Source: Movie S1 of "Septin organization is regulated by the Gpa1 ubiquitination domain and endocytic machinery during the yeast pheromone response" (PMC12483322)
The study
The authors film budding yeast (Saccharomyces cerevisiae, MATa) exposed to the mating pheromone α-factor in microfluidic chambers, and compare strains carrying mutations in the Gα protein Gpa1 or deletions of other genes.

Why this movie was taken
It compares two pheromone doses in one strain, gpa1 G302S-ΔUD. The G302S change disrupts binding of the RGS protein that turns Gpa1 off; ΔUD removes Gpa1's ubiquitination domain. Left panel: 300 nM pheromone, the dose used for the other strains in the long microfluidic time courses; right panel: 1000 nM (labels in frames). Images are DIC (transmitted light, grey). The cells also carry Bem1-GFP and Cdc3-mCherry, but no fluorescence is shown. One image every 20 min for 12 h; no clock or scale bar is visible in the frames supplied.

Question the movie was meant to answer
How do cells of this strain behave over 12 h at each of the two pheromone doses, in shape, growth and division?

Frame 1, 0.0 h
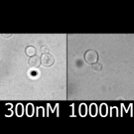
These MATa budding yeast sense α-factor through the receptor Ste2, which makes Gpa1 swap GDP for GTP and release Gβγ. From earlier work, free Gβγ drives the Fus3 MAPK cascade, which through Far1 arrests cells in G1, and it also recruits Far1–Cdc24 to activate Cdc42, so that growth concentrates at one site and builds a mating projection, or shmoo. The RGS protein Sst2 normally speeds GTP hydrolysis on Gpa1, letting Gβγ be recaptured. Here G302S blocks that brake, which should make cells hypersensitive, while loss of the ubiquitination domain probably alters Gpa1's turnover or trafficking. The experiment asks whether a threefold higher dose changes how this strain arrests, polarizes or returns to division.

At the start, the cells still have the form of vegetative growth. At 300 nM, a cluster of about four round to oval cells includes a large cell with a smaller partner attached, and at 1000 nM a large cell carries a smaller one, probably its bud or newly made daughter; outlines alone cannot show whether cytokinesis is finished. No cell has a clear projection, so any signalling has not yet reshaped the wall. Cells already past Start would be expected to complete division before arresting.

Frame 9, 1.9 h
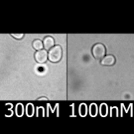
Cells at both doses are moving from budding to pheromone-directed growth. At 300 nM, the large cell's partner expands during the first 0.7 h. The round cell first seen beside the other large cell is replaced by a smaller one that enlarges by 1.2 h, most likely a new bud after the first cell left. If so, that mother was already past Start or was not yet arrested. I see no further buds by 1.9 h, which fits Far1-dependent G1 arrest but is too short to prove it.

From about 1.2 h, the large 300 nM cell narrows toward one end and is wedge-shaped by 1.9 h, an early broad projection where Cdc42 probably directs secretion. At 1000 nM the daughter enlarges, pivots against its mother and becomes pear-shaped by 1.7 h; the mother also tapers. Their narrow ends lie near the shared junction, suggesting polarity started beside the division site. A focus shift sharpens the outlines, but the asymmetry persists. With so few cells, no dose difference is yet clear.

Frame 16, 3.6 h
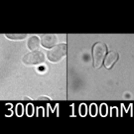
Cells at both doses have committed to polarized growth, and early tapers are lengthening into mating projections. At 1000 nM, the mother extends a blunt, broad process from the narrow end seen earlier, already evident by 2.4 h and longer and more sharply outlined by 3.6 h. Its daughter elongates more modestly and swings alongside it. Because the mother keeps building at one site, its Cdc42 patch has probably stayed put over this interval, with actin cables delivering vesicles and wall enzymes there.

At 300 nM, the lower cell of the cluster, still rounded at 1.9 h, has a pointed end by 2.4 h, is a clear teardrop by 2.9 h and keeps lengthening. The large wedge-shaped cell elongates out of view, its flank indented by 2.9 h where body meets projection. These two grow in different directions, so probably each follows its own internal cues rather than a shared gradient. Their neighbours also enlarge, though focus shifts blur exact sizes.

No new bud appears, strengthening the case for G1 arrest with continued growth. Both doses drive projection; a dose difference is not yet established.

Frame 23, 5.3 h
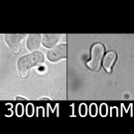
Several cells now relocate growth instead of extending their original axis, so polarity is active but not fixed. At 300 nM, the teardrop cell lengthens as a broad cylinder until about 4.3 h, then turns sharply: a narrower lobe starts at one side of its distal end by 4.6 h and is a blunt projection by 5.3 h. The neighbour at the cluster's edge also grows a projection. At 1000 nM, the mother's tip swells by 4.3 h and bears a side process by 4.6 h, pointed by 4.8 h, while the daughter narrows to a small beak. From 4.8 to 5.3 h the same image of this pair is repeated, so it cannot show whether they paused.

The mother held one growth site until about 4 h, so her turn suggests that the Cdc42 patch then wandered or was replaced by a nearby one. Polarity patches that wander before settling are known in pheromone-treated yeast (PMC9767377). The 300 nM lobe is open to the cell body without a bud-like neck, favouring a projection over a return to budding. Both doses still show redirected growth, with no clear dose difference.

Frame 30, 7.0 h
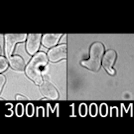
The cells at 300 nM are escaping G1 arrest and budding again, while the pair at 1000 nM keeps making projections. The lower 300 nM cell's lobe narrows to a small knob by 5.5 h. By 6.2 h a large oval bud sits beyond a constricted neck at that tip, and by 7.0 h the mother's end looks closed off, so cytokinesis has probably occurred. The tapered cell above it starts a bud beside its tip by 6.2 h, and this swells into a rounded cell body by 7.0 h. The earlier lobe was therefore a projection whose end became a bud site.

Probably G1 cyclin–Cdk1 overcame Far1, and the polarity machinery already at the tip was reused, with septins forming the neck. At 1000 nM, the mother's side process lengthens slowly and the daughter's beak becomes a bent finger, with no large bud. This is the first apparent dose difference: arrest fails sooner at 300 nM, though only a few cells are visible.

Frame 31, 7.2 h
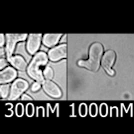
The 300 nM lineage has probably entered another division cycle. A small oval bud now sits at the lower mother's tip, beside the neck of its recent daughter, where only a smooth margin was visible at 7.0 h. A second rounded body, faint before, is now clear on the daughter's other side, though its parent is uncertain. Budding next to the last division site fits the axial pattern of haploid yeast, in which septin-associated landmarks such as Bud3 and Axl2 direct Cdc42 through Rsr1. A new bud also strengthens the case that the previous division finished and that arrest has not been restored.

Other cells now crowd in from the neighbouring area, probably pushed by growth around them, although flow could also move them.

At 1000 nM, the mother's side process lengthens slightly and its tip rounds, while the daughter's finger barely changes. Without a clear neck, the mother's process still looks like a projection, so the dose difference persists.

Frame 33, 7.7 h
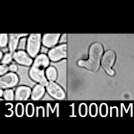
The 300 nM lineage is cycling, with new growth going mainly into buds. Within one new image of this panel, the small bud at the lower mother's tip swells into an oval nearly as large as a daughter cell while the mother's body enlarges little, as expected when Cdc42-directed actin cables send secretory vesicles through the neck. Its broad, rounded outline suggests growth has spread over the bud surface, the isotropic phase that Clb–Cdk1 is known to promote.

The second rounded body also enlarges, and its narrow end meets the daughter near her birth site. It is probably the daughter's own bud, though it could have come from the mother. A small round body among the neighbours may be another new bud, but crowding hides its parent.

The 1000 nM image is a repeat, as it was at 0.5, 2.9 and 5.3 h, so it cannot show whether growth there has stopped. Fewer distinct images have passed at 1000 nM than at 300 nM, so cells shown side by side may not have spent exactly the same time in pheromone.

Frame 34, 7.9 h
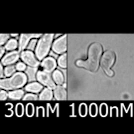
Division and growth at 300 nM now crowd the colony enough to slide whole cells sideways. The bent lower mother, the body beside her and several neighbours all shift the same way by most of a small cell's width, while the dark particle that has lain against this cluster since 0 h stays where it was. The particle therefore passes from the mother's inner curve to her opposite flank. Her wall need not have been remodelled, and she still reads as one bent cell, with a rounded upper part around a vacuole-like compartment and a lower part leading to her bud site. The push probably comes from growth and division nearby, perhaps helped by flow.

The small round neighbour has enlarged, supporting a growing bud, while another cell has moved into the adjoining gap. A club-shaped neighbour now in view still carries a long, broad extension, probably left from its pheromone-shaped growth.

At 1000 nM, the mother's process and the daughter's finger lengthen or thicken only slightly, without bud necks. Both still look like projections, consistent with continued arrest.

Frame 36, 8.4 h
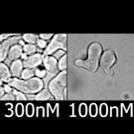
The 300 nM colony keeps expanding, and whole cells now slide together as a packed sheet. The club-shaped cell moves inward by about a cell length, bringing its tapering extension fully into view, and the oval, squarish and small round cells beside it appear to keep their relative places. Growth and division nearby probably push the group, perhaps helped by flow. The club cell's old extension persists because its wall is rigid, while small bright bodies newly wedged among its neighbours are probably buds or young daughters, though their necks are hidden. The bent mother can no longer be picked out, so her lineage is lost to view just as its members were dividing.

At 1000 nM, the mother's process lengthens a little and narrows behind a rounder tip, without a clear septum or bud neck. The daughter's flank becomes more angular, as it would if growth were starting at a new site, although tilt could look similar; her finger fades, probably tilting out of focus. Both still look arrested but polarized.

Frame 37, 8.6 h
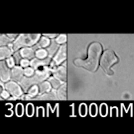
The 300 nM colony is now so crowded that cells are replaced in view within one interval. The club-shaped cell is gone, and several small, smoothly rounded cells lie among larger ones, some overlapping as if stacked. They look like recent buds or daughters, consistent with continued cycling, but the reshuffling is too large to link them to parents or count new divisions. Growth pressure, perhaps with flow, probably drives the movement. The dark spot stays in place while its surroundings change, supporting a fixed feature rather than part of a cell.

At 1000 nM, the daughter's angular flank sharpens into a pointed shoulder, with a deeper hollow between it and her finger. This is probably a second projection starting as Cdc42 activity moves to a new site, though tilting could exaggerate it. Her finger is crisp again, so its earlier fading was focus or tilt. The mother's process broadens slightly, without a clear bud neck, so pheromone-directed growth probably continues.

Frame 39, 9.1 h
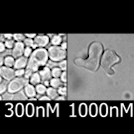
The 300 nM population now looks mostly proliferative. Small round to oval cells fill the field, many near the size of ordinary budding yeast, as expected if they were born after arrest failed and spent little time enlarging in G1. Among them lies a much larger teardrop cell with a broad tapering end and a big round internal compartment, probably its vacuole. It is probably an older cell that enlarged during arrest and still carries the pheromone-shaped wall. The cells have been reshuffled again, so lineages cannot be followed, and some cells may have been pushed or carried in rather than born here.

At 1000 nM, the daughter's pointed shoulder extends outward and its tip rounds, while the hollow beside her finger deepens. This strengthens the reading of a second projection over tilt: Cdc42-directed growth has probably moved there, since her old finger lengthens little. The mother's process hardly changes. Neither cell shows a bud neck, so the dose difference persists.

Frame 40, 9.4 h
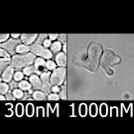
The 300 nM population is a mixture of cells with different arrest histories. The large teardrop cell has moved out of view, and two long, broad cells now lie among many small round to oval ones. The long cells probably enlarged during pheromone arrest and keep that shape in their rigid walls, while the small ones are probably recent daughters. One cell beside the fixed dark spot bears a small knob at its end, possibly a new bud, but reshuffling prevents me from tracing it back. This tempers my "mostly proliferative" reading: cells are being exchanged through the field, so their numbers do not measure division here.

At 1000 nM, the daughter's newer projection becomes slightly blunter and her older finger looks more hooked, so minor growth at both sites is possible, though tilt could contribute. The mother's process reaches slightly farther, but its end blurs with focus. Neither cell shows a bud neck, consistent with sustained G1 arrest with slow polarized growth.

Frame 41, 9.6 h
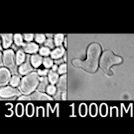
The 1000 nM pair is still growing at chosen sites. The daughter's newer projection reaches farther and narrows toward its tip, while her older finger does not lengthen, so Cdc42-directed secretion has probably settled at the newer site. The mother's process, now in sharper focus, ends in a rounded knob with a slight waist behind it. This could be a swelling projection tip or the first hint of a bud, as when the 300 nM lobe became a bud site. Without a clear septum or neck, I still favour a projection and continued arrest.

At 300 nM, the colony is packed tightly enough that many cells meet along flattened sides, and the neighbours have been exchanged again. Three cells now press against the fixed dark particle, which keeps its place while they come and go. A small round body touches the narrow end of a teardrop cell, a possible mother–bud pair, though simple contact would look similar. Large cells persist among the small ones, consistent with mixed arrest histories.

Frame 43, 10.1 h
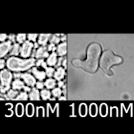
The 300 nM population remains a dense mixture of small cells and cells that still record an earlier arrest. A long, curved cell has come into view, with a rounded body and a broad, tapering extension. It probably built that projection during pheromone-directed growth, and its rigid wall keeps the shape. The very large cells seen at 9.6 h have moved away, and small round to oval cells surround it. One oval cell has a small bright body against its flank, possibly a bud, but no neck is resolved. If these cells secrete the α-factor protease Bar1, such crowding could lower the local pheromone and favour cycling, though the strain's BAR1 status is not given.

The 1000 nM image is again a repeat, so it says nothing about growth or arrest in this interval.

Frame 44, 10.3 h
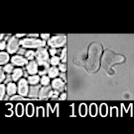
The 1000 nM daughter is still directing growth into her newer projection. Relative to her body, it reaches slightly farther, with a full, rounded tip, while her older finger curls into a blunter hook with little added length. This fits Cdc42-directed secretion staying mainly at the newer site. The mother's process gains no clear length and its outline fades and becomes irregular. It has probably tilted out of focus, since the rest of the cell keeps a smooth margin, although local wall damage at the tip cannot be excluded. Neither cell shows a convincing bud neck, so arrest probably continues.

At 300 nM, the packed cells have been exchanged again and the long curved cell is gone. Most cells now in view are small and round to oval, but one long cell still suggests past pheromone-shaped growth. One oval cell tapers into a small lobe that could be a bud, though a neighbour touching its end would look similar. The dark spot remains in place among new neighbours, again favouring a fixed feature.

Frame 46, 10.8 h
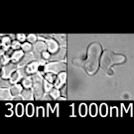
The 1000 nM pair remains polarized, and the mother may be shifting growth to another place. Her process again has a smooth, continuous margin with a rounded end, so its ragged outline at 10.3 h was focus or tilt and not wall damage. Her opposite flank, broadly rounded before, now tapers to a blunter point and reaches slightly farther. This could be another projection starting as Cdc42 activity moves, though a roll of the cell would look similar. The daughter's newer projection extends only marginally, and her older hook does not lengthen. Neither cell has a clear septum or bud neck, so arrest probably continues.

At 300 nM, the packed cells have been exchanged again. Large, elongated and angular cells now lie among small round ones, and many press together along flattened sides or overlap at different depths. The large cells probably enlarged during pheromone arrest, so the population is still mixed and not uniformly back to normal budding. The dark spot keeps its place.

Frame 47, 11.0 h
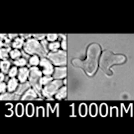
The 1000 nM pair continues slow polarized growth without dividing. The mother's opposite end keeps its blunt taper and reaches slightly farther, which modestly favours a new growth site over a simple roll, although her whole body has also shifted a little. Her older process is clearer, with a full oval tip only slightly wider than its base. That could suit an early bud, but its interior still seems continuous with the body, so I favour a projection. The daughter's newer projection lengthens marginally and her hook hardly changes. Cdc42 activity probably persists, perhaps at more than one site in the mother, while G1 arrest holds.

At 300 nM, the cells have been exchanged again, and compact round to oval cells now fill much of the field. One small cell is two-lobed, possibly a mother and bud, but no neck is resolved. A large teardrop cell nearby probably retains its pheromone-shaped wall, so arrest histories remain mixed. A kidney-shaped cell curves around the dark particle. The particle may be bending it, or may only be hiding part of an oval cell, as it darkened part of the bent mother at 7.7 h.

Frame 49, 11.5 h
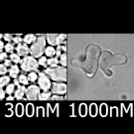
Proliferation at 300 nM, perhaps with flow, still pushes the colony as a packed sheet. The large teardrop, its small round neighbour, the angular cells beside them and the kidney-shaped cell all move together by about a cell length past the dark particle, keeping their order. Movement this coherent can be followed, unlike that of the last few hours, when cells were replaced in view between images. Away from the particle the kidney-shaped cell is a smooth oval. Either the particle had bent it and turgor has since pushed the wall back out, or the particle had only hidden part of it. The teardrop's body persists beside many small cells, so arrest histories remain mixed. The two-lobed cell no longer shows two clear lobes, so I cannot confirm a bud.

At 1000 nM, the daughter's newer projection reaches slightly farther from her body and now has a waist at its base. It could be early budding, but without a clear septum I still favour a projection and continued arrest. The mother's process does not clearly lengthen, and a focus change doubles the outline of her tapered end, leaving growth there unproven in this interval.

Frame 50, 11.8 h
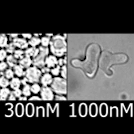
The 1000 nM cells are still building projections and still, by their outlines, undivided. The daughter's newer projection reaches marginally farther and now broadens smoothly into her body, so the waist I raised as possible early budding was probably a focus effect. The mother's older process is also open to her body through a wide base, and her opposite end stays tapered with at most slight further growth. Cdc42-directed secretion probably continues slowly under Far1-dependent G1 arrest.

At 300 nM, the packed sheet advances by roughly a cell length, with the large rounded cell, its bright round neighbour and the oval cell keeping their order. Proliferation, perhaps with flow, probably drives this. The dark particle is hidden, as expected if cells have been pushed across it. Large vacuolated and elongated cells remain among small ones. Escape at 300 nM and persistent polarized arrest at 1000 nM suggest that a higher dose maintains arrest longer, though only two cells represent it.

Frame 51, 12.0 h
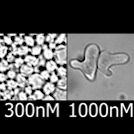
The 1000 nM pair is still growing by polarity and not by division. The mother's tapered end is now sharper and reaches farther from her rounded opposite end, which strengthens the case for a second growth site that my last note left unproven, although a slight roll could contribute. The daughter's newer projection also lengthens relative to her body, while her hook does not. Both extensions stay open to their cell bodies without a bud neck, so Cdc42-directed secretion probably continues under G1 arrest at 12 h.

At 300 nM, the packed sheet moves again by up to about a cell length, and the large rounded cell keeps its round neighbours. The long cell above it is gone, leaving a gap and smaller cells; it was probably displaced or moved out of focus, though lysis cannot be excluded. Large cells among many small ones still record past arrest in a population that escaped, but the two visible cells at 1000 nM remain a thin comparison.

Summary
Pheromone-activated Gpa1 frees Gβγ, which is known to arrest cells in G1 through Fus3 and Far1 and to focus growth through Cdc42. G302S removes the RGS brake on that signal. At both doses the cells, budding-type at 0 h, tapered by 1.9 h and built broad projections by 3.6 h. By 4.8 h several had redirected growth to new sites.

The doses then diverged. At 300 nM, buds were visible by 6.2 h, including one at a projection tip, and were large by 7.0 h; probably G1 cyclin–Cdk1 overcame Far1. By 7.9 h the crowded colony was sliding as a sheet, by 9.1 h small round cells crowded around larger, pheromone-shaped ones, and the field stayed packed to 12 h. At 1000 nM, the mother and daughter formed no convincing bud neck. The daughter left her first finger, began a second projection at 8.4–8.6 h and extended it by about the width of the original mother cell by the end. The mother's side process had nearly stopped by then, and her far end grew out from 10.8 h.

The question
Partly answered. At 300 nM the cells arrested and polarized for about 5 h, then resumed budding and crowded the field (7.2, 9.1 and 12.0 h). At 1000 nM two cells kept enlarging by projections without visible division (7.2, 10.8 and 12.0 h). This suggests that the higher dose prolongs arrest in this strain. The 1000 nM side shows 31 distinct images against 36, so if every image is 20 min apart its last one is at 10.0 h; even so, no bud appears hours after budding resumed at 300 nM. Only two cells represent the higher dose, cells moved through the 300 nM field so counts there do not measure division, and outlines do not show G1 or septins directly. In the paper's companion movie at 300 nM, two outlined wild-type cells make successive projections, and two outlined gpa1-G302S cells swell; none visibly divides in 12 h, nor do small cells take over the field. Early escape is therefore not seen with G302S alone, which hints that losing the ubiquitination domain contributes, but these are few cells and a ΔUD-only strain is not shown.

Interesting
First, the 1000 nM daughter stopped extending her hooked finger while a new projection grew from about 8.4 h, as wild-type cells do at 300 nM in the companion movie. In other work the polarity adaptor Ste50 leaves a first shmoo for a second (PMC9767377), so her polarity site probably moved or was replaced. I am confident of the switch, less of its cause. Bem1-GFP and Cdc3-mCherry imaging would show whether the patch wanders or reforms, and where septins lie.

Second, at 300 nM a projection tip became a bud site (6.0–7.0 h), so escaping cells may reuse existing polarity machinery. In bar1-deleted cells under uniform pheromone, cells that had shmooed did not bud even after 16 h (PMC4831791), so here signalling has probably weakened or pheromone has fallen locally. Confidence is moderate. Cdc3 rings with a Whi5 exit marker would test the reuse.

Third, many small 300 nM cells kept compact shapes although pheromone was presumably still supplied. Daughters may inherit desensitization, or crowding and Bar1 may lower local pheromone; cells carried in are also possible. Confidence is low. Wider-field lineage tracking, a pheromone-response reporter, and bar1Δ cells under faster flow would separate these.

